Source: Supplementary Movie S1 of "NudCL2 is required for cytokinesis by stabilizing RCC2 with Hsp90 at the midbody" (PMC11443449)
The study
The authors use CRISPR/Cas9 to knock out NudCL2, a co-chaperone of Hsp90, in human HEK-293 cells, and compare dividing wild-type and knockout cells (two lines, KO-1 and KO-2) by live imaging.

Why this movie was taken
It belongs to a set (Movies S1–S6) comparing control and knockout cells in division. No individual caption is available; from its position as first in the set it is probably the wild-type control, but the genotype is not printed in the frames, so this is unsure. Single panel, greyscale differential interference contrast (DIC, transmitted light); no fluorescent marker is visible in the frames supplied. Taken with a 40× oil objective on a spinning-disk microscope at 37°C, z-series every 5 min, 30 frames. The clock is hours:min; 00:00 is defined as the first frame where separating sister chromatids are observed. The first frame carries no clock; the last reads 02:20. No scale bar is visible.

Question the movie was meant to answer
How does the cell's shape change during and after division, and does the cell complete its division within the filmed period?

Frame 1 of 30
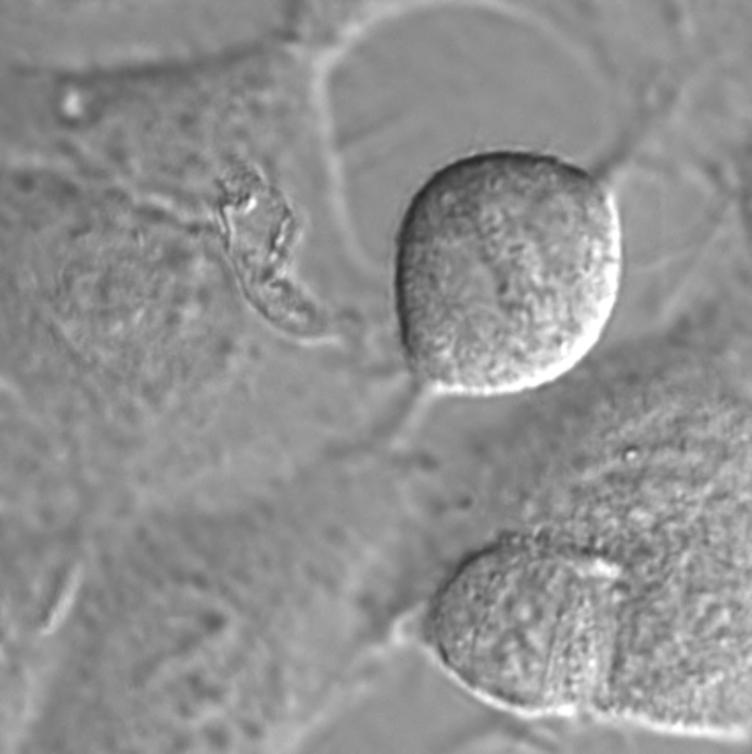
The rounded cell at the centre is in mitosis and probably in metaphase, just before its chromosomes separate. Counting back at 5 min per frame from the final 02:20, the clock's zero falls at the next frame, so sister chromatids should part within minutes.

Its flat neighbours remain spread, as in interphase. In other adherent cells, mitotic entry loosens adhesions while osmotic pressure and a stiff actomyosin cortex round the cell, making room for the spindle. The smooth, steep contour here fits that tense cortex. Tethers at two opposite corners, probably retraction fibres or remaining processes, still anchor the cell; such attachments can orient the spindle and later guide respreading. A coarser band between two smoother zones may be the metaphase plate, lying across the tether axis, but unlabelled DIC cannot confirm it.

After anaphase, the central spindle normally activates RhoA at the equator, an actomyosin ring constricts, and the daughters remain joined by a microtubule-filled bridge until ESCRT-III cuts it. NudCL2 helps Hsp90 stabilise client proteins, so the comparison asks whether losing it disturbs furrowing, shape control or final separation. No furrow or polar blebbing is visible yet. This cell is probably the wild-type reference, though its genotype is unmarked.

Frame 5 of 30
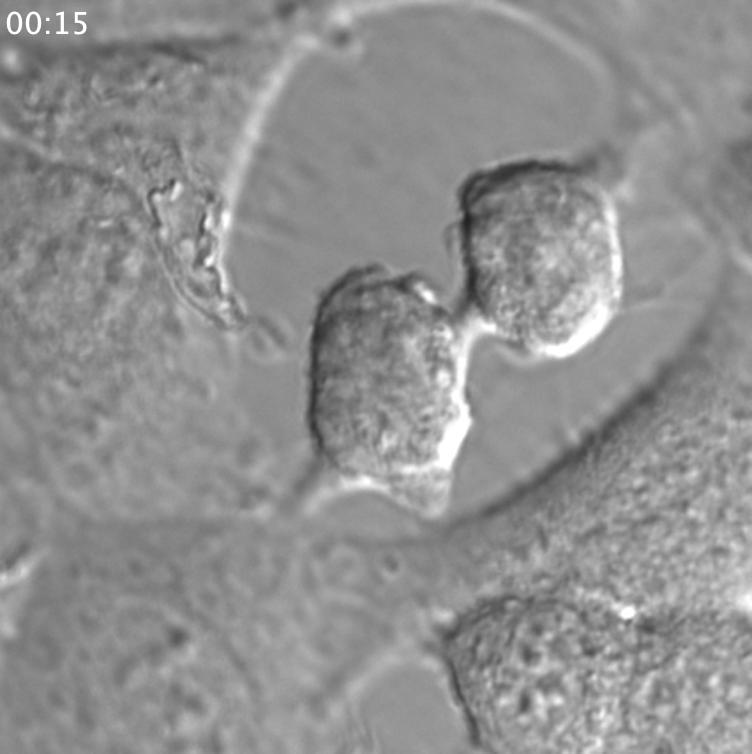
The cell has passed through anaphase and nearly completed furrowing within 15 minutes, leaving its daughters joined by a short, narrow neck. At 00:00 a smooth zone opened between two granular regions, consistent with chromatids moving apart and a central spindle excluding organelles. By 00:05 the cell had lengthened and indented on both sides; most ingression followed by 00:10, as expected of an actomyosin ring constricting at the equator.

Division ran along the axis between the tethers, one now held by each daughter, which supports the earlier plate reading and fits attachment-guided spindle orientation.

Small blebs appeared near the poles at 00:05. At 00:10 larger ones covered the daughters' shoulders beside the furrow as well as the side near one tether, and they had partly subsided by 00:15. They probably vent pressure where the cortex is weak as the equator contracts; at the poles this can help to keep a furrow centred, whereas blebs beside the furrow suggest that the cortex was yielding more widely. The protrusion persisting beside one tether could be a bleb or the start of respreading. The neck is presumably becoming the intercellular bridge; abscission has not occurred.

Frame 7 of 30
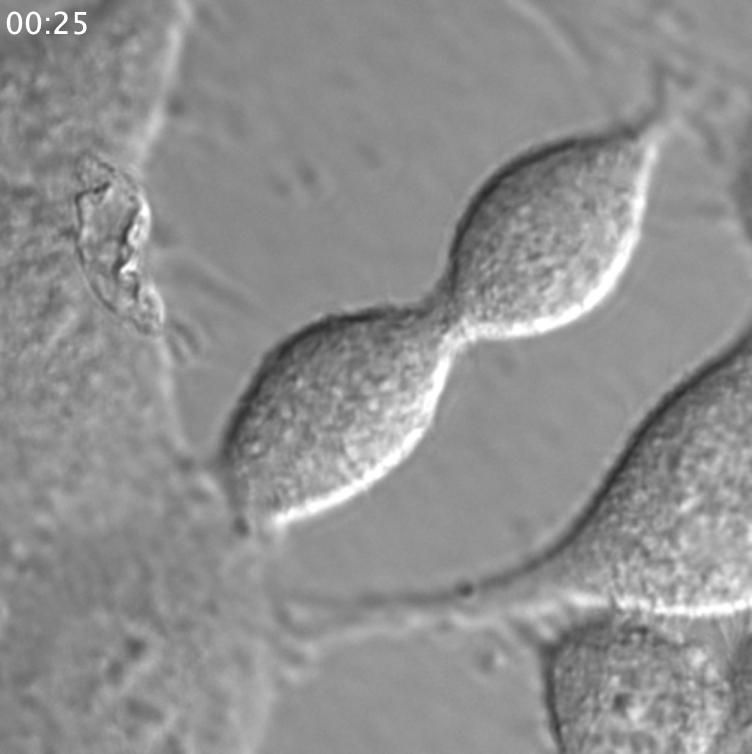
The daughters have left the blebbing phase and begun to elongate, probably as mitotic exit softens their cortex and lets adhesions reform. By 00:20 the distinct blebs were gone and both cells were round, although the flank of the daughter beside the flat cells stayed bumpy next to the neck until it smoothed by 00:25. The protrusion beside the tether had also withdrawn, so it was probably a bleb rather than early respreading.

Over the next five minutes both daughters stretched into spindle shapes, each tapering into its old tether. Respreading is therefore starting along the pre-existing attachments rather than evenly around each cell, which supports their suggested guiding role; in other cultured cells, daughters respread along retraction fibres (PMC7614879). The daughters may be pulling themselves outward, but neighbours could also be stretching them: the surrounding gap widened as the cell alongside drew in its edge and thickened.

The neck remains continuous and has not visibly thinned further; if anything, the daughters now merge into it more broadly. Ingression has probably stalled at the bridge stage, where midbody microtubules normally resist closure. Outward pull should put the bridge under tension, and in HeLa cells high tension delays ESCRT-III-dependent abscission (PMC9730121).

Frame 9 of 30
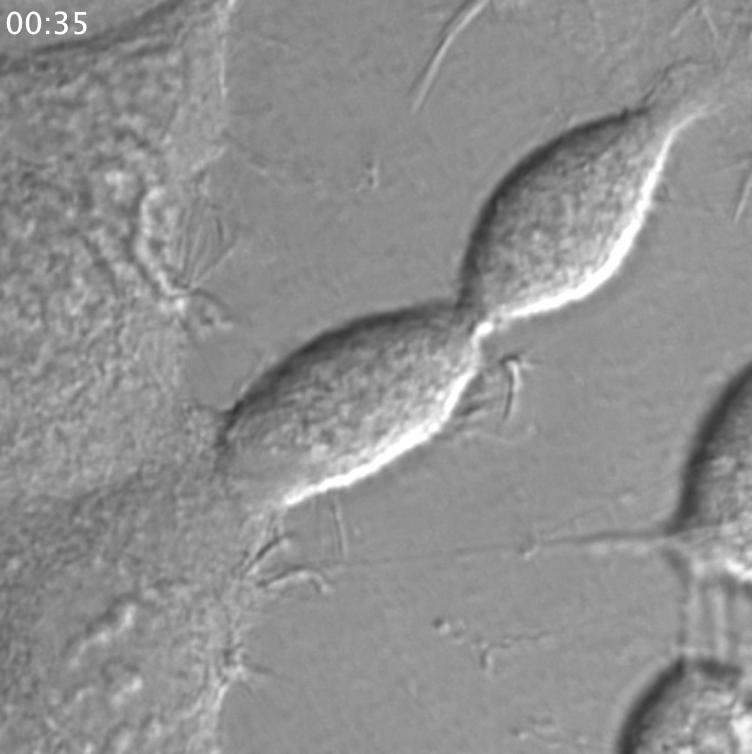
The daughters are moving from simple tapering to active respreading while still joined at the neck. By 00:35 the far end of one daughter has broadened into a thin, ruffled veil at its tether, and the other blends into a flatter margin against its neighbour. That second daughter has also put out a small, fine-ribbed protrusion next to the bridge, probably Rac- and Arp2/3-driven lamellipodium or filopodia, so spreading is no longer confined to the tethers.

The cleft between the daughters has sharpened and the neck looks narrower, which suggests that the bridge is still compacting rather than stalled, as I proposed; a focus shift toward the substrate makes this tentative. No separation is visible.

The thick neighbouring cell retracted its process from a broad taper to a thread within ten minutes, while fine fibres came into view between it and the cell beyond. It could be rounding for mitosis or simply migrating away.

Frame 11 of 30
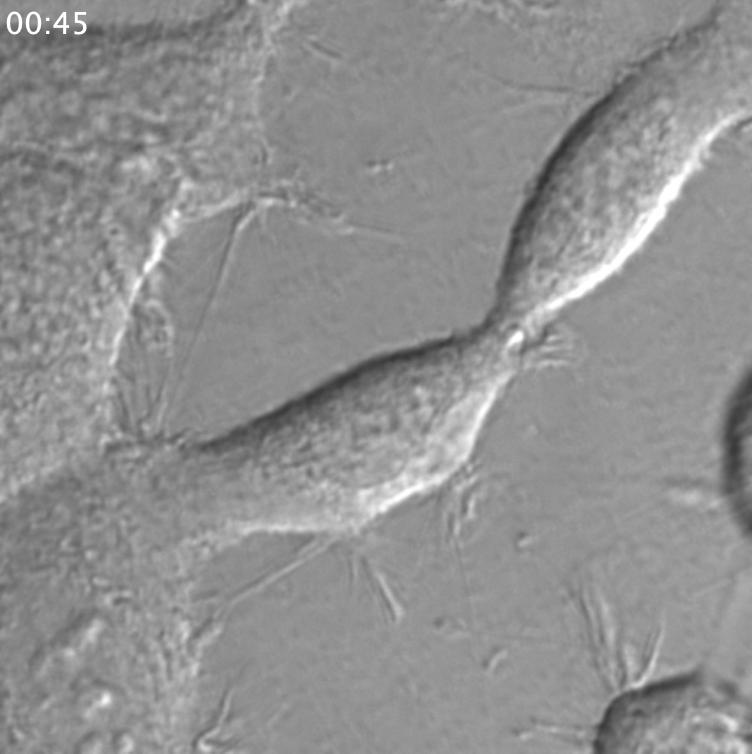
Both daughters are now respreading in earnest, flattening and crawling apart along the old tether axis while still joined. The daughter beside the flat neighbours stretched into a low wedge, and by 00:40 a thin, granule-poor skirt with fine spikes had formed along its free side near the bridge, probably an actin-rich lamella that excludes organelles. Its sister moved outward as its leading end broadened, so the ruffled veil seen earlier was probably the start of directed spreading.

Their opposed pull opened the cleft and drew out the cell ends flanking the neck. A compact refractile spot persists there and could be the midbody, though DIC cannot identify it. The neck has not clearly thinned since 00:35, so continued compaction is unsupported; no cut is visible.

Around them, the thick neighbour withdrew its thread and retreated, while the flat neighbour's margin pulled back into an arc, leaving taut fibres. The daughters may therefore be stretched partly by moving neighbours as well as by their own traction.

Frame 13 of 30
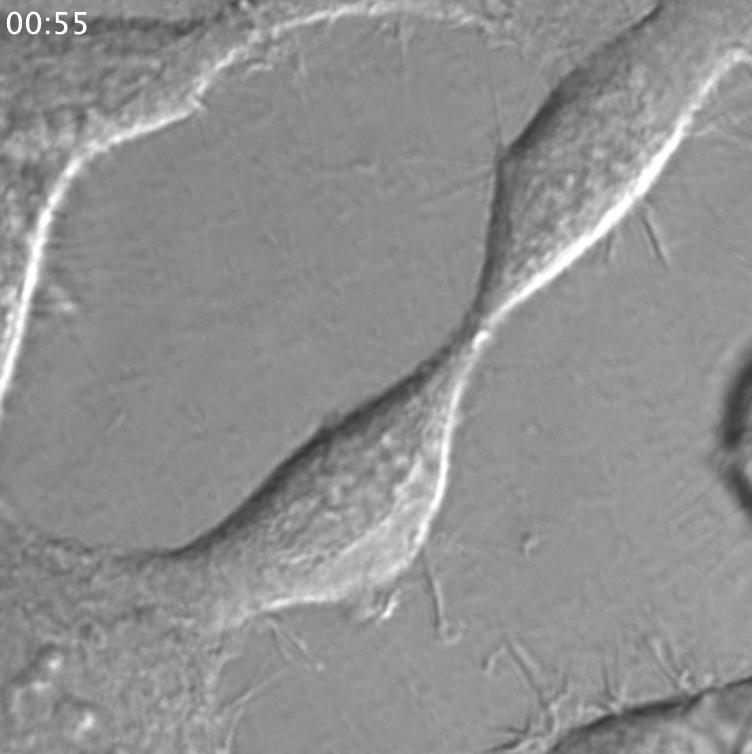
The daughters are stretching their connection into a thinner bridge, still uncut at 00:55. Between 00:45 and 00:55 the neck narrowed and its flanks lengthened into tapered arms as the granular body of the daughter beside the flat cells moved away. This revives the case for continued compaction that I had called unsupported. Traction is probably drawing cytoplasm out of the bridge; further cortical constriction could contribute. The refractile spot persists in the narrowest part, consistent with a midbody but not proof of one.

The spiky protrusion beside the bridge collapsed to a small clump by 00:50 and was gone by 00:55, so that adhesion was transient. That daughter instead keeps a broad, granule-poor lamella farther out, while its sister has developed a corner with fine fibres, probably a new anchor. The smooth inward-curving edges between such points suggest contractile actin under tension.

The flat neighbour's fibres had vanished by 00:50 as its margin withdrew, leaving less obvious pull there, although the daughter remains joined to the adjoining flat sheet and moves with it.

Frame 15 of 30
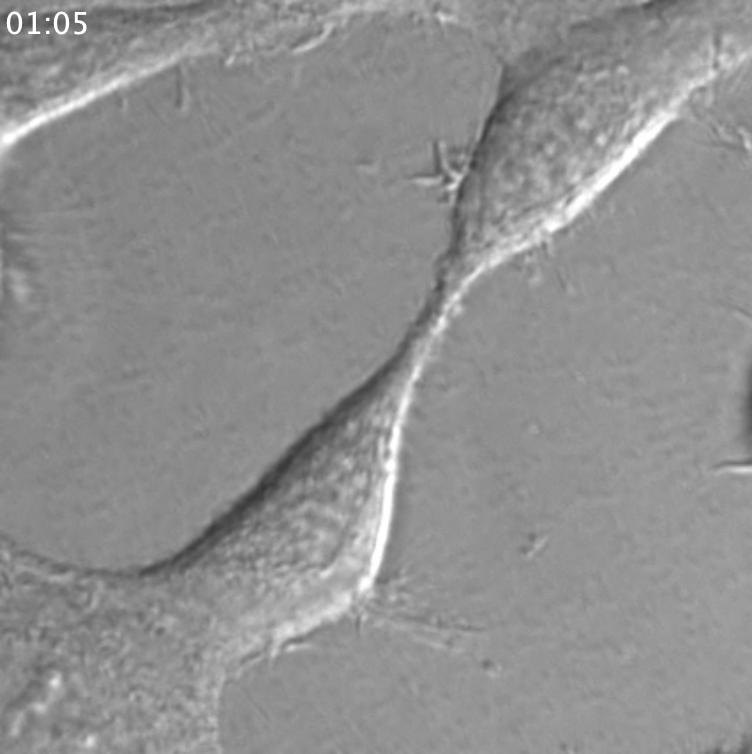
The daughters are lengthening their bridge under tension without cutting it. By 01:05 the short pinch has become a longer, straighter arm, mostly because cytoplasm has drained from its end nearest the daughter beside the flat cells. The narrowest part has not clearly thinned, so this looks more like traction than further ring constriction. The bridge also slid sideways with both cells, so it is probably not firmly stuck to the substrate.

The refractile spot broke up into a row of tiny ribs along the bridge edge. It may therefore have been a surface fold or microspike rather than a midbody, contrary to my earlier suggestion.

Adhesions are turning over quickly. The sister's corner fanned out fine fibres at 01:00, then lost its point, leaving a spiky clump by 01:05. The gap between its outer side and the cell beyond narrowed, suggesting a new contact. The other daughter drew its lamella into a sharp, fibre-bearing corner, probably a contractile anchor, as the flat neighbour withdrew further.

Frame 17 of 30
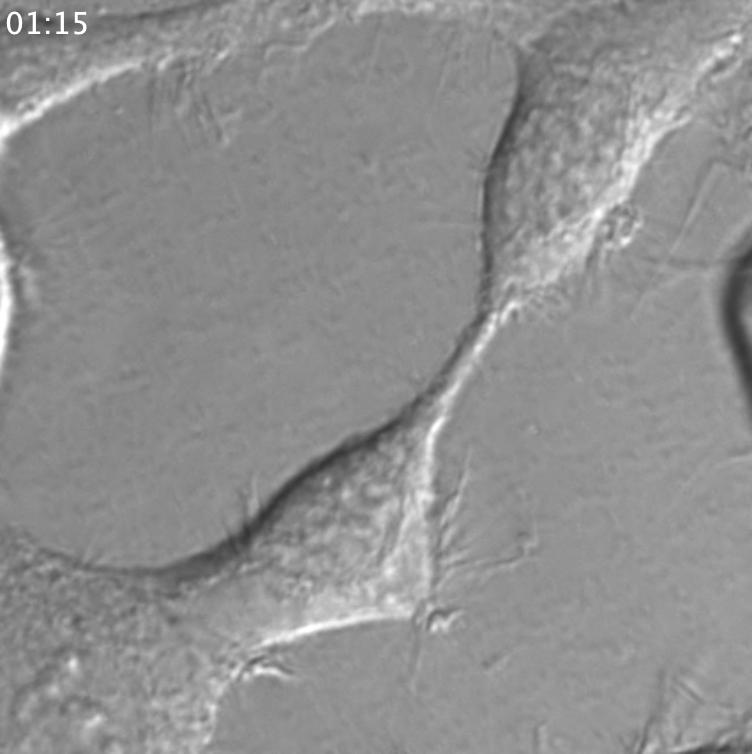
The daughters are now spreading sideways more than pulling apart, and their bridge remains intact at 01:15. The daughter beside the flat cells pushed its fibre-bearing corner forward and spread a thin sheet behind it, while fine spikes appeared along the free side facing away from the old attachments. Its lower edge drew into a smooth arc, which fits contractile actin strung between adhesions.

Its sister reversed sides: the spiky clump lasted through 01:10 but had gone by 01:15, leaving a smooth edge, while the opposite margin ruffled beside the bridge and then flattened into a frayed fringe. Protrusive activity, probably Rac-driven, is thus shifting both cells the same way and carrying the bridge sideways with them.

The bridge became smoother and more even but hardly longer or thinner, so the rapid lengthening has slowed. Its tiny ribs also vanished, favouring transient surface folds over a midbody, though an unlabelled midbody could still be hidden inside.

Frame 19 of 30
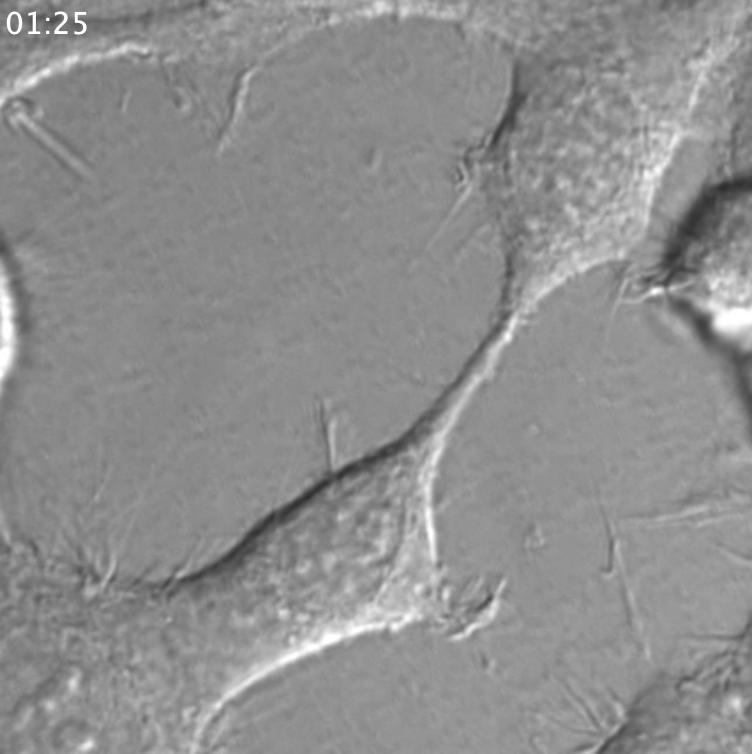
Both daughters are flattening and rebuilding contacts, while their intact bridge draws out further, growing about a third longer and roughly a tenth thinner by 01:25. The sister loses the frayed fringe beside the bridge by 01:20, replacing it with a smooth concave edge. On its opposite margin a spiky tuft appears, then broadens as that steep side flattens. Protrusion is therefore now on both sides, so the shared sideways shift I described was brief.

The daughter beside the flat cells withdraws most of its fine spikes by 01:20, but its corner persists and puts out a new ruffle by 01:25. Its lower edge and the flat neighbour's lose the kink between them and form one arc, perhaps because contractile actin is coupled across their junction.

A thick, rounded cell advances toward the sister and extends a spiky tuft to its outer corner, probably making contact. Both flanks of the bridge have emptied into the cell bodies, so the pause in lengthening is over and net pull along it probably persists despite traction in several directions, though tension cannot be measured here.

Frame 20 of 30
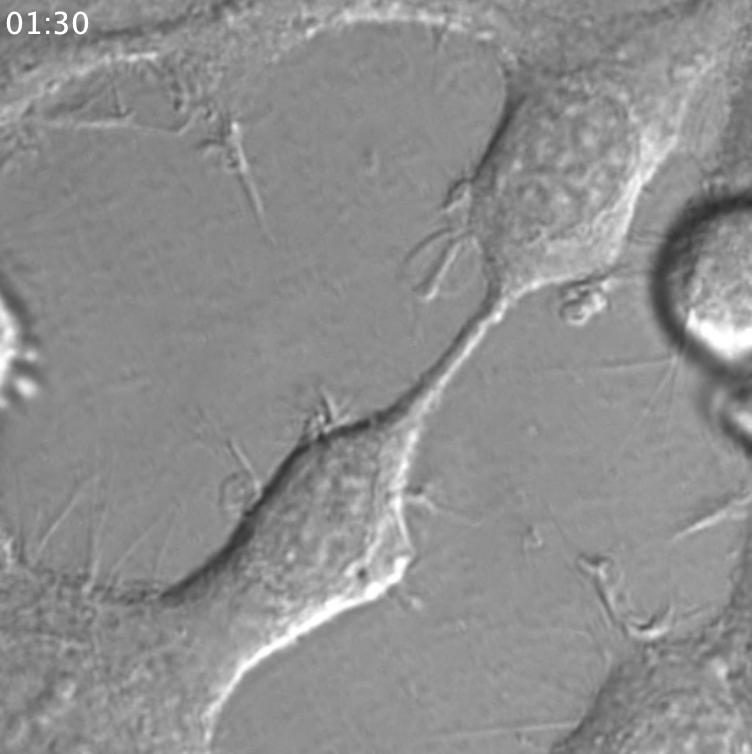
The daughters are shifting protrusive activity to the side opposite the fibre-bearing corner, and their intact bridge moves slightly that way and shortens by about an eighth by 01:30. The daughter beside the flat cells has lost its corner ruffle and pulled that corner in, leaving a stub and a steeper edge, while its body has moved somewhat toward its sister. On its opposite side it raises a ruffled, spiky tuft and a small thin-edged protrusion. The corner was therefore a weaker anchor than I suggested; contractility probably drew it in once adhesions there turned over, and losing that hold may have let the bridge recoil.

The sister bulges the same way as its tuft grows into finger-like projections. A rounded, granular nucleus now stands out in its flattening body, as expected once the nuclear envelope has re-formed. Its outer corner carries only a small clump, while the thick cell has withdrawn its spiky tuft and presents a smooth, round edge with fine fibres. Their suspected contact was brief at most; that cell could be entering mitosis or simply retracting.

The bridge is straighter but not clearly thinner, so cell movement still gives no sign of abscission.

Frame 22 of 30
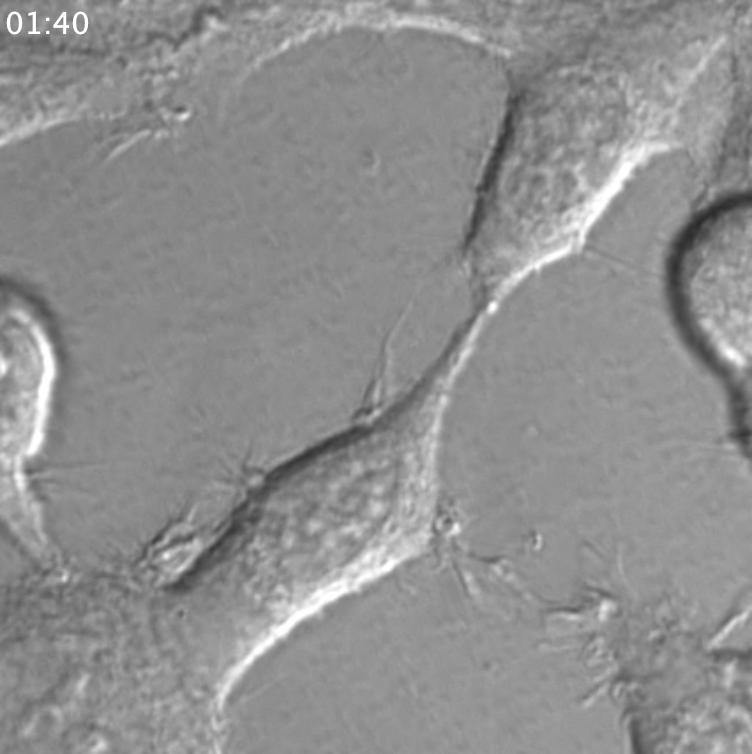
The daughters keep the slackened arrangement begun at 01:30, and their uncut bridge shortens by a further fifth as one arm refills. By 01:40 the end of the daughter beside the flat cells had filled into a broad cone, although its main body hardly advanced. Cytoplasm has probably flowed back into the arm that traction had drained, implying weaker outward pull. The narrowest part nevertheless became about a fifth thinner, so refilling stops short of it and its narrowing is not simply stretch. It lies toward the sister's end beside a small refractile spot, faintly traceable since 01:30 and possibly a midbody or just a surface fold. In HeLa cells, daughters moving back together precede abscission by 10–15 minutes (PMC9730121), but no cut is visible.

Protrusions still fail within minutes. At 01:35 the daughter beside the flat cells spread a thin sheet along its free side and curled a ruffle near the bridge; both collapsed to spikes and a clump by 01:40, as expected if new lamellipodia adhere poorly. Its opposite corner smoothed, then regrew spikes toward a neighbour extending its own, so the one-sided shift I described was brief.

The sister lost its finger-like projections. Fine fibres linked its corner to the thick cell at 01:35, leaving one thread by 01:40, so that contact may have recurred.

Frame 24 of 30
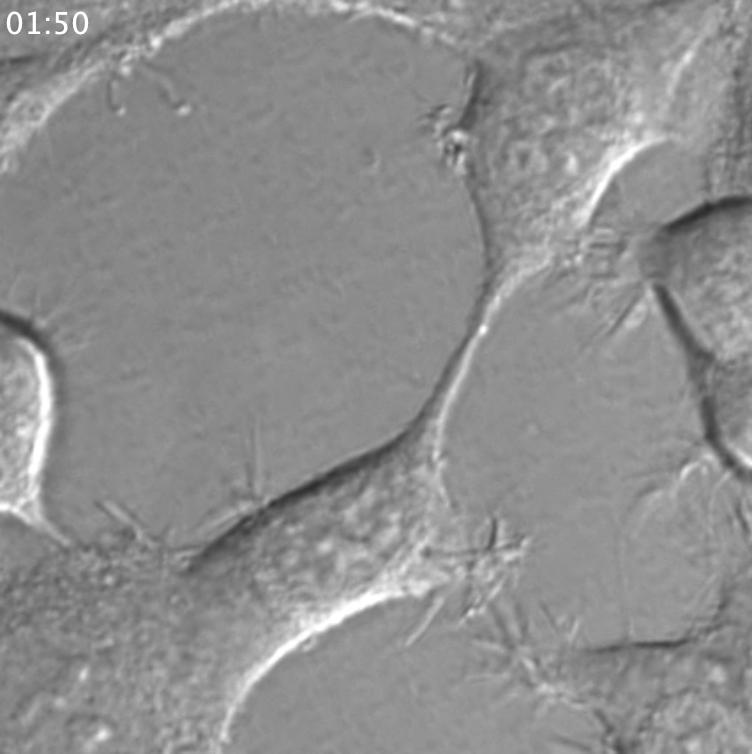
The daughters are pulling against new lateral contacts, and their uncut bridge is drawing out again, so the relaxation I described was brief. By 01:50 the broad cone of the daughter beside the flat cells has narrowed into a slender arm, probably as cytoplasm drained back into its flattening body. The refractile spot has persisted since 01:40 and now lies within the bridge, with a drawn-out arm on either side. A midbody is therefore somewhat more likely than a surface fold, though still unproven.

That daughter broadened its corner into a thin lamella whose spikes meet those of the neighbour, probably exploratory filopodia starting an adhesion. Its sister raised a fibre-ribbed sheet on the opposite side at 01:45, which collapsed to a clump by 01:50, while its inner corner spread toward the thick cell.

The thick cell reached back with a pointed process, and fine fibres span the gap. Such respreading argues against the mitotic entry I suggested.

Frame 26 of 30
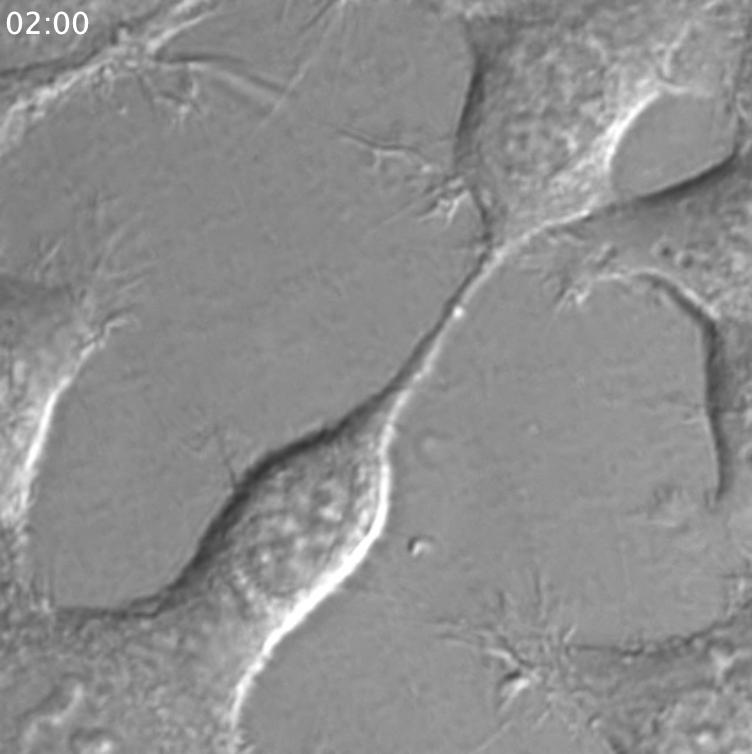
The two daughters' side contacts now go opposite ways: one fails and the other consolidates, while their bridge lengthens and stays uncut at 02:00. The daughter beside the flat cells lost the spiky corner I thought might be starting an adhesion. By 01:55 it had shrunk to a stub trailing a curved fibre, and by 02:00 that side was smooth, with a tiny curled remnant nearby, possibly membrane left behind. Probably its adhesions released under actomyosin tension, and the freed body swung into line with the bridge as a narrow spindle.

Its sister's inner corner instead met the thick cell's broadening process, and their margins now run as one continuous edge, probably an early cell–cell junction. That cell has flattened, further weakening the idea that it was entering mitosis.

The refractile spot travelled with the bridge, as a midbody would, although a membrane-borne granule would too. The bridge has straightened without clearly thinning there, so pull along it has probably risen, but nothing indicates abscission.

